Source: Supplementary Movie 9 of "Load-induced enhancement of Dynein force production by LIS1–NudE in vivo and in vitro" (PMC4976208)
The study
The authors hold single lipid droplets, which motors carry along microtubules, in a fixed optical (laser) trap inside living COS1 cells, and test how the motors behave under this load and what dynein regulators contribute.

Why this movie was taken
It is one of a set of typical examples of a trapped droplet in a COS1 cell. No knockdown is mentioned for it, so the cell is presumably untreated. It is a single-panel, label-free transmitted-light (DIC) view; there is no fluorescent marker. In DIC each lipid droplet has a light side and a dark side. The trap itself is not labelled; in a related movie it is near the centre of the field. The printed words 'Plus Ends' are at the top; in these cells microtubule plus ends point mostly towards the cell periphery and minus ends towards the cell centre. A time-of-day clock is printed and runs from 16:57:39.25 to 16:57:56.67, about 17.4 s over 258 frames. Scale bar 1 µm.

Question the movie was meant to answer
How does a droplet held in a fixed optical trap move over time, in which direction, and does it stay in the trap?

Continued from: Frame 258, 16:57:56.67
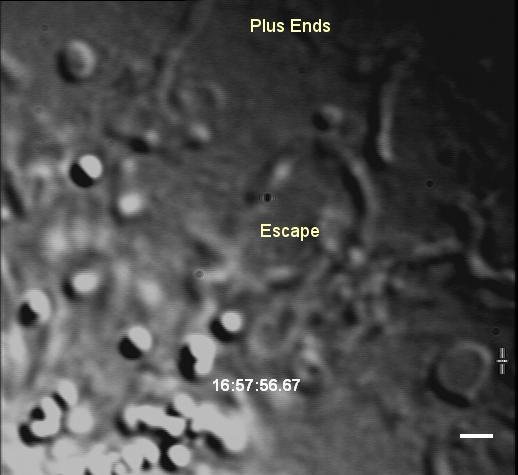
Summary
Kinesin and dynein move lipid droplets along microtubules, generally toward the periphery and cell centre respectively, while a fixed trap resists displacement like a spring. Droplets moved both ways at first; then the whole specimen shifted at 16:57:40.72, probably a stage move bringing to the trap a droplet that had just run outward, and nearly settled by 41.05. By 41.51 the labelled droplet kept its place as cytoplasm slid past, the first good evidence of trapping. At 42.45 it snapped about 0.11 µm inward in one frame, probably released from a weak outward pull, then stayed within about 0.03 µm of its new place for over 11 s, although free droplets nearby ran, paused and reversed. Inward runs in the lateral cluster reached about 2 µm/s (51.0–52.6, 54.3–56.7), probably dynein-driven; the first of these droplets appears to have turned and come back. From about 53.9 the trapped droplet moved inward and sideways without falling back: 0.1 µm by 54.26, about 0.2–0.3 µm by 55.1, then, after about 55.5, 0.6–0.7 µm more at roughly 1.1 µm/s. It kept going and faded out of focus by 56.67.

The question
The droplet is held from at least 41.51, begins a sustained inward displacement at about 53.9, and escapes after about 55.5, inward and sideways, toward the side where minus ends should lie. The steady position from 42.5 to 53.9, the 1.5 s creep, the departure leading to 56.06 and the empty position at 56.67 show this. The movie clearly answers whether it stays and in which broad direction it leaves. It partly answers how motors behave under load: slow progress held near the trap, then faster movement away. Force is not shown, and very brief excursions could be missed. No failed inward attempt precedes the escape, so this one example does not itself show forces growing over successive attempts, as reported for these cells [PMC6335402]. Dynein is the likely driver, but neither the motor nor the local microtubule is visible, and depth change may have helped.

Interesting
First, the droplet stayed quiet for 11 s, then left in one persistent pull, slow at first and fast later. Motors may have newly bound, been activated, or been freed from opposition; the slow phase may be motors working against the trap's spring. The timing is clear, the cause a guess; high-speed position and force recording with labelled microtubules and acute dynein inhibition could separate these.

Second, the small inward snap at 42.45 suggests that the droplet was first held slightly outward of the trap centre. It had been running outward before capture, so kinesin may have been pulling, but a tether stretched by the stage move is also possible. I am confident of the jump and unsure of its cause; recording force from the moment of capture, with and without kinesin inhibition, would test it.

Third, the droplet lost contrast as it escaped. A track sloping in depth could carry it out along the trap's axis, where optical traps are usually weaker, so the escape may need less force than a lateral one. I am moderately confident of the depth change; three-dimensional tracking with axial trap calibration would test its contribution.

